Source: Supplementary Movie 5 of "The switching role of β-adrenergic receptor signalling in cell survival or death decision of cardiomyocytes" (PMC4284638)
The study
The authors combine a mathematical model with experiments on cultured cardiomyocytes freshly isolated from adult rat ventricles, to ask how different strengths of β-adrenergic stimulation bear on whether the cells survive or die. The stimulant is isoproterenol (ISO), which acts on both β1 and β2 receptors.

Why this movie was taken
It is one of a set comparing untreated cells, cells given H2O2 (100 µM, used as a cell-death inducer) and cells given ISO before H2O2. Here cells had 10 µM ISO for 12 h, then H2O2. One panel, greyscale, apparently transmitted light; no fluorescent marker is mentioned. The authors score survival by counting rod-shaped cells with intact sarcomeric structure. Automated microscope, 37 °C. The printed clock runs 0:00 to 11:00, apparently h:min, which with about 67 distinct frames fits one image per 10 min; the caption instead says 5 h at 5 min intervals, and the methods 10 min intervals for 5 h. No scale bar in the frames.

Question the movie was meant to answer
After H2O2 is added to cells pretreated with 10 µM ISO, does cell shape or structure change, in how many cells, and when?

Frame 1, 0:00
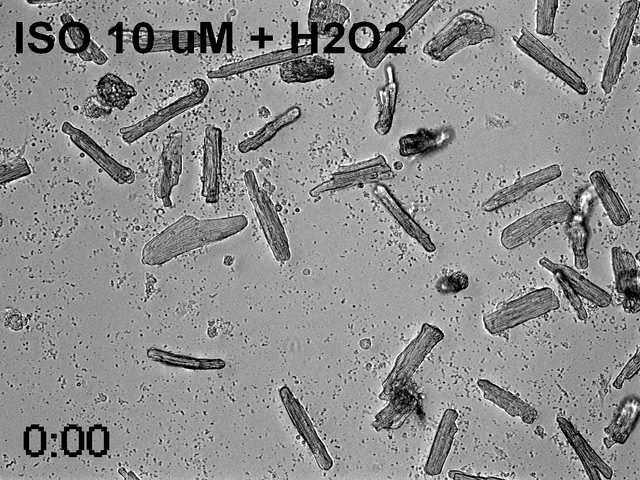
These are adult rat ventricular myocytes, separated from their neighbours but still brick- or rod-shaped because densely packed myofibrils run end to end inside them. Many show that lengthwise grain, and some have blunt or stepped ends where they probably once joined other cells; the cross-striations of individual sarcomeres are not clearly resolved here. A myocyte stays long only while ATP lets myosin release actin and pumps keep resting calcium low. If either fails, it can hypercontract irreversibly into a short, dense body, so shape is a readout of viability, though not of the death pathway.

Isoproterenol drives β1 receptors through Gs, cAMP and PKA, raising calcium cycling and workload. β2 receptors also couple to Gi, which in other work supports survival through PI3K–Akt. Strong, prolonged stimulation can instead favour death, for example through ICER repressing CREB-driven Bcl-2. H2O2 then challenges mitochondria and calcium handling, testing which way 12 h at 10 µM has tipped the cells.

At time zero most myocytes, about thirty-five counting those cut by the field edge, remain elongated. A handful are already compact, dark and irregular, probably casualties of isolation, culture or the ISO exposure, which one frame cannot separate. These must be excluded when counting later collapses.

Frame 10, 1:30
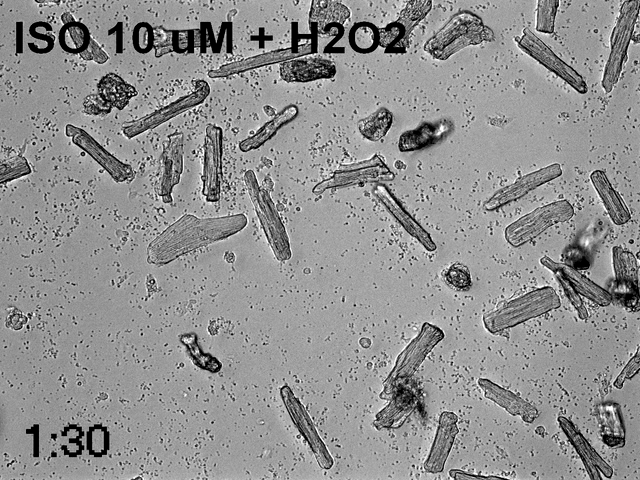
A minority of myocytes fail one at a time while most hold their resting length. A thin rod in the lower left is still extended at 0:20, has shortened and bent by 0:30, and is a kinked stub by 0:40. A loosely attached cell near the right side crumples by 0:40 and another in the upper middle by 1:00. Two rods under the label instead fail from their ends: one draws in from a roughened end by 0:40 and then stops part-way, while the other's upper end crumples by 1:20 and both its ends are granular by 1:30.

Such lasting shortening suggests hypercontracture: either calcium overload drives the cross-bridges, or ATP loss leaves myosin locked to actin in rigor. H2O2 could cause both by damaging mitochondria and calcium transport. A start at the ends hints that calcium or ATP control is lost locally first. The staggered timing probably reflects each cell's own reserve running out. Neither apoptosis nor ISO's contribution can be read from shape alone.

The round, dense cell right of centre was already compact, so its flatter look is not a new death and is probably reorientation or settling.

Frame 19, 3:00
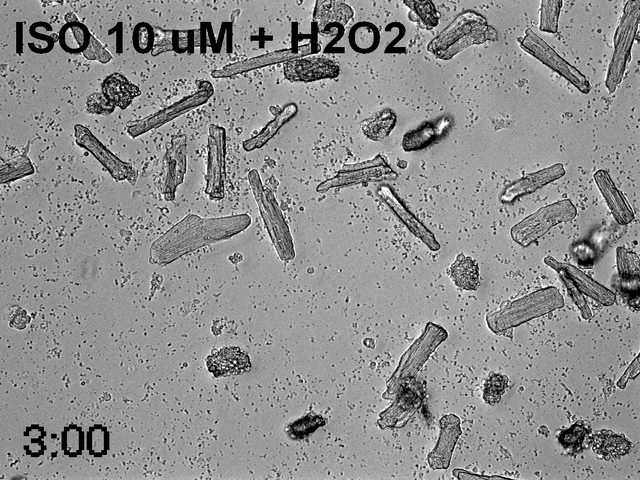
A second wave of failure sweeps through a few myocytes after a quieter hour, and some already collapsed cells move into a further stage. The rod under the label that was crumpling at its ends is a granular mass by 1:40; by 2:30 that mass has gone and a dense, blebbed body sits just above, probably the same cell. The rod near the lower middle keeps its length to 2:30 and is a dense clump by 2:40. Another to its right shortens modestly by 2:40 and is a granular ball by 2:50, and the rod in the lower right corner is compact by 3:00. Gradual shortening before collapse suggests that calcium control or ATP supply may slip before contracture runs away.

The round dense cell at 2:30, and the kinked stub and the loose corner cell by 2:50, take on a broader, bubbly outline. This probably reflects membrane blebbing over a contracted myofibril core, perhaps with swelling, though tipping or settling could contribute. Blebbing fits both oncotic and apoptotic death.

Most rods still hold their shape. One on the right has shortened by about a fifth by 2:30, with one end roughened, and a short rod at the bottom is shorter with bulging ends, so susceptibility remains uneven and partial contracture can again be strongest at the ends.

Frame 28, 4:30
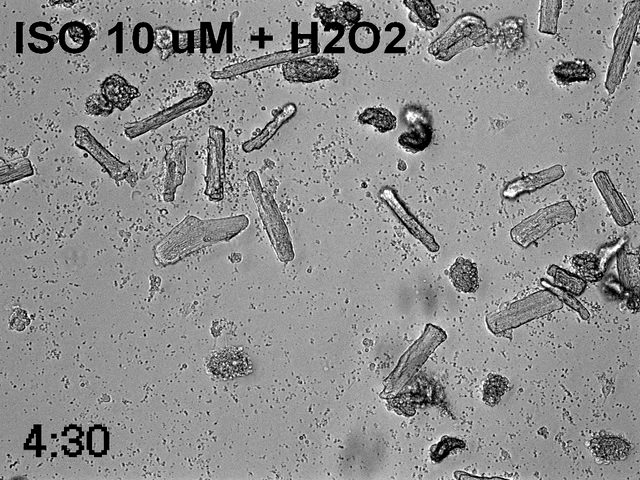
Failure continues cell by cell, with a burst between 4:00 and 4:20, so several hours of H2O2 keep pushing individual myocytes past their limit. A short rod at the bottom becomes a dense curved body by 3:20, a ragged myocyte near the centre is a clump by 3:30, and a broad cell at the top edge has balled up by 4:00. By 4:20 the long rod at upper right and one beneath the label are compact, and the flared cell at the foot of the lower-middle clump has turned bubbly. One of the crossed rods on the right is a blunt block about half its length by 4:10, while the thinner rod beside it stays extended, so reserves differ even where exposure is shared.

The pale broad myocyte takes another course: it shortens slowly, by nearly a tenth, and its lengthwise grain begins to fade, so its myofibrils may be losing alignment without contracting fully.

Dead cells also lose their hold: the central clump and two older dark bodies have left by 4:20, probably through weakened adhesion, although fluid movement could remove several together. Counting only attached bodies would therefore underestimate death.

A little over twenty myocytes remain elongated or only partly shortened, but length alone does not prove their sarcomeres or membranes are intact.

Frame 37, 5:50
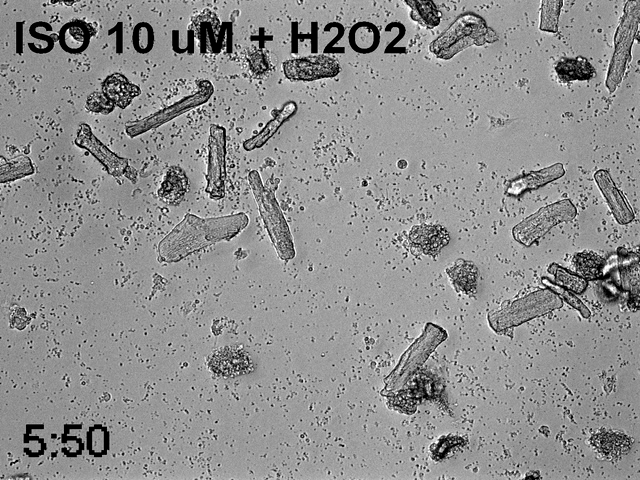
Myocytes keep dying individually, and the newest casualties show contracture and surface breakdown close together. The rod beneath the label that had stopped part-way since 0:40 is a bubbly mass by 4:40, so partial contracture can pause for hours and then finish. The ragged cell at left is still extended at 5:00 and is a granular ball by 5:10. The long central rod is extended at 4:50, a short thick stub drawn toward its lower end at 5:00, and a bubbly mass in that place by 5:10, so the mass is almost certainly the rod itself. The long rod beneath the label holds until 5:20 and is compact near its former midpoint by 5:30, so its two ends were drawn inward, as myofibril hypercontracture would do.

The blebs suggest membrane detaching from the cytoskeleton, perhaps as calcium-activated proteases cut the linkage and ion pumps fail.

The pale broad myocyte shortens a little further and loses most of its lengthwise grain without collapsing. Its myofibrils have probably lost their order, so it no longer counts as structurally intact even though it is still long.

More corpses have detached or drifted away, while about fifteen myocytes remain elongated, most with little change in length.

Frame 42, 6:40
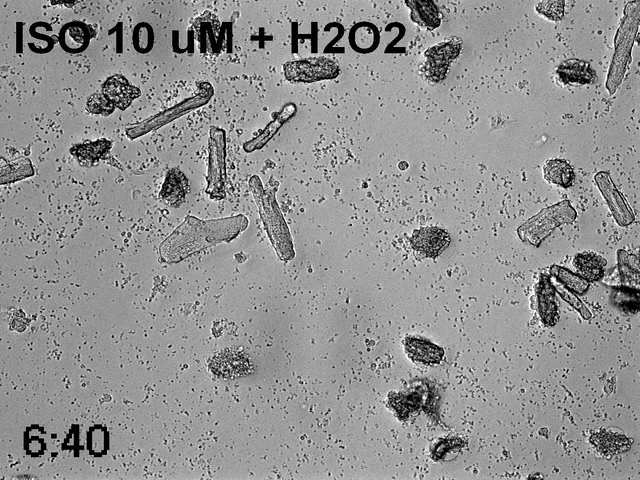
Failure accelerates: six myocytes still elongated, partly folded or partly shortened at 5:50 are compact by 6:40, leaving about ten extended. The dumbbell-shaped cell at left goes by 6:10, leaving a thin strand behind, and the broad rod in the crossed group by 6:20. A cell at upper right shortens before balling up by 6:30, when the folded cell at the top has also condensed. The short rod at the top edge follows by 6:40.

The rod on the lower-middle clump reveals an intermediate stage: its free end is rough and granular at 6:20 while the rest stays extended, and by 6:40 the cell is a dense block. Contracture may therefore begin locally and spread along the myofibrils, perhaps as calcium enters through a damaged end. The touching neighbours of the collapsed broad rod do not change, which argues against simple contact spread.

Two older bodies leave by 6:10, so the dead continue to detach.

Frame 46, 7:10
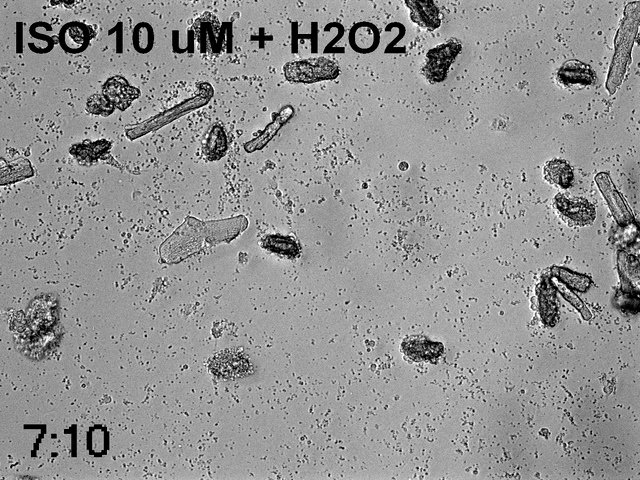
Three more myocytes go into contracture, leaving about seven clearly extended, and two of them strengthen the idea that failure can start at one end. The central rod is frayed and granular at its upper end by 6:50, then a dense block near its opposite end by 7:00. The short rod above it forms a rough knob at its lower end by 7:00 and by 7:10 has drawn up toward its upper end. Calcium entering a damaged end, or local ATP loss, could start this, with the still-attached end probably acting as anchor. The broad rod on the right is compact by 6:50, too quickly to show an origin.

The block that condensed by 6:40 already has a blebbed margin at 6:50, so surface breakdown can follow contracture within about ten minutes.

At least six older corpses leave their places. The bubbly masses newly lodged beside the right-hand rod and at far left are probably drifting corpses, not new deaths.

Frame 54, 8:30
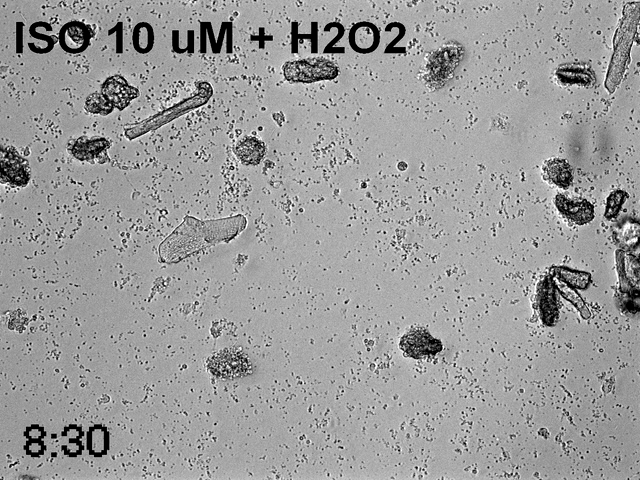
Contracture takes two or three more myocytes, leaving about five clearly elongated, so failure is slower than in the 5:50–6:40 burst, partly because few intact cells remain at risk. The rod at the left edge is compact by 7:30. The right-hand rod holds until 8:10 and is a small dense body near its former midpoint by 8:20, suggesting that both ends pulled inward rather than one staying anchored. The thin short rod is extended at 7:50 and gone by 8:00, with a granular ball near its lower end. That may be its contracted remains, but a drifting corpse had lodged there at 7:50, so its collapse is uncertain.

An older corpse at upper middle goes from dense to loose and bubbly between 7:40 and 8:00, so surface breakdown can also come long after contracture. Several others detach.

The pale broad myocyte now holds its reduced length. Fine transverse texture at one end suggests some ordered sarcomeres, but the rest of the cell is granular, without the lengthwise grain it began with. It is therefore more likely damaged and unable to contract than resistant, though shape cannot decide.

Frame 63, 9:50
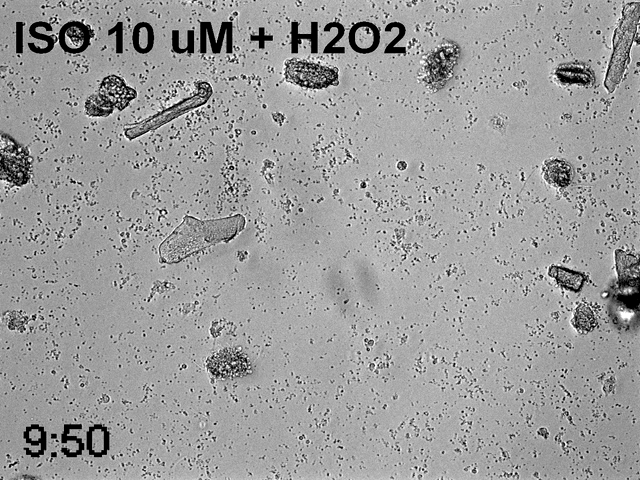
Contracture slows to one clear new casualty, the thin rod of the crossed group, leaving about four myocytes extended. This cell outlasted its broad neighbour by more than two hours, yet it is still long at 8:40, a compact body toward its free end at 8:50, and a granular ball at that end by 9:00. That sequence makes the ball almost certainly the rod itself, though a drifting corpse cannot be fully excluded. Sharing the same surroundings evidently did not synchronise the two, so each cell's own calcium or ATP reserve probably set the timing.

The partly shortened rod beside it keeps its blunt shape, so partial contracture need not run to completion within hours.

The broad neighbour's dense remains become wider and bubblier by 9:30, swing away by 9:40 and are gone by 9:50; loosening grip and tipping could explain this as well as blebbing. About five other corpses also leave. The hooked, corner and pale broad myocytes hold their shape, but whether they are protected or merely non-contractile stays open.

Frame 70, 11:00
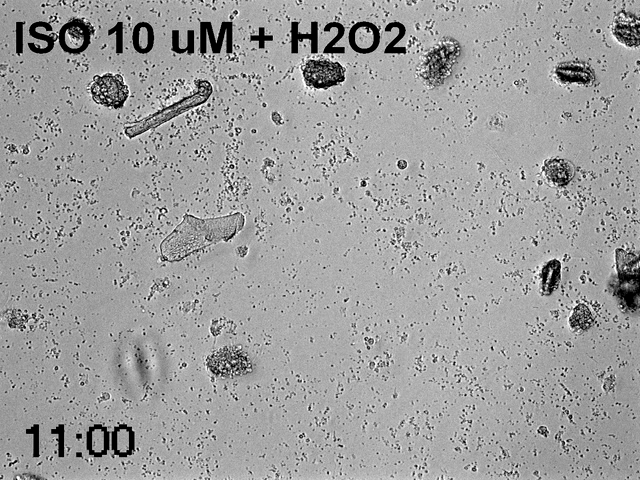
The last responsive myocytes now fail, leaving two of about thirty-five clearly elongated, plus a cut-off, obscured cell at the right edge that cannot be scored. The corner rod keeps its length to 10:40 and is a dense body near its upper part by 10:50, so even after more than ten hours contracture takes at most one interval. The partly shortened block, steady for more than five hours, completes its contracture in steps: it is slightly shorter by 10:10, a small square by 10:20, and narrow and dense by 10:30. Turning on edge may add to the last step, but the earlier shortening shows that its stability was a pause rather than a safe endpoint.

The round corpse on the right carries a smooth, clear bulge by 10:00, supporting true blebbing: membrane lifted by fluid off the contracted core. Other corpses reshape, leave or drift past.

The hooked and pale broad myocytes hold their length. The pale one stays granular, without its starting lengthwise grain, so it has probably lost structure and the ability to contract; the hooked one may be resistant. This heavy loss cannot be credited to ISO from this field alone.

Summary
Adult ventricular myocytes stay rod-shaped while ATP lets myosin release actin and pumps keep resting calcium low. Under H2O2 after 12 h of 10 µM ISO, these cells failed individually, most collapsing within one or two intervals into a compact, probably hypercontracted body. About thirty-five were elongated at 0:00, with a handful already compact. Scattered collapses by 1:30 and around 2:40–3:00, then a sharp burst at 4:10–4:20, left a little over twenty at 4:30 and about fifteen at 5:50. A second run of losses from 6:10 to 7:10 cut this to seven; about five remained at 8:30 and two by 11:00, plus one unscorable cell at the edge.

Calcium overload or ATP-loss rigor could drive the contracture; shape cannot distinguish them. Some rods stopped at partial length for hours before finishing. Many collapsed cells became bubbly, probably by blebbing, and many left the field as adhesion apparently weakened. Of the two survivors, the hooked cell kept its length, but the pale broad one shortened by about a fifth and lost its lengthwise grain.

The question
Shape changes in nearly all cells: all but two or three of about thirty-five elongated myocytes are lost as rods, roughly half by 5:50, with bursts at 4:10–4:20 and 6:10–7:10. Frames 0:00, 4:30, 5:50, 7:10, 8:30 and 11:00 show this. The movie answers the shape question clearly, but structure only partly, because sarcomeres are not reliably resolved and corpses drift away or move. Timing follows the printed clock; if the caption's 5 min interval is right, all times halve. The moment of H2O2 addition is not shown.

The matching movies give context, one field each and counted by eye. Most untreated cells are still rods at 11:00, so culture and imaging alone do not explain the loss. The H2O2-only field also keeps only a few rods, so 10 µM ISO shows no obvious protection. The field whose frames are labelled 10 nM ISO, although its caption says 10 µM, keeps about half or more. Replicates are needed before reading a dose effect.

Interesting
Touching myocytes fail hours apart: in the crossed group, the broad rod collapses by 6:20 and the thin one by 8:50. Cell-specific calcium or ATP reserve may set the timing. I am confident of the asynchrony, not its cause. Imaging calcium, mitochondrial potential and ATP in the same cells would test which predicts collapse.

Contracture may start at the ends. Six rods looked rough, crumpled or knobbed at one or both ends before full collapse (0:40, 1:20, 2:30, 6:20, 6:50 and 7:00), perhaps because calcium entered through a damaged membrane. My confidence is moderate, since 10 min sampling is coarse. Faster calcium imaging with a membrane-impermeant dye, and local laser injury in normal or low calcium, would test it.

The pale broad myocyte loses its grain between 3:00 and 6:40 yet never collapses, so it may have died without contracting, through membrane leakage or myofibril damage, and counting shape alone could overstate survival. The change is clear and its texture stays as contrasty, so focus is an unlikely cause; death is a guess. Propidium iodide, electrical pacing and α-actinin staining at the end would decide.

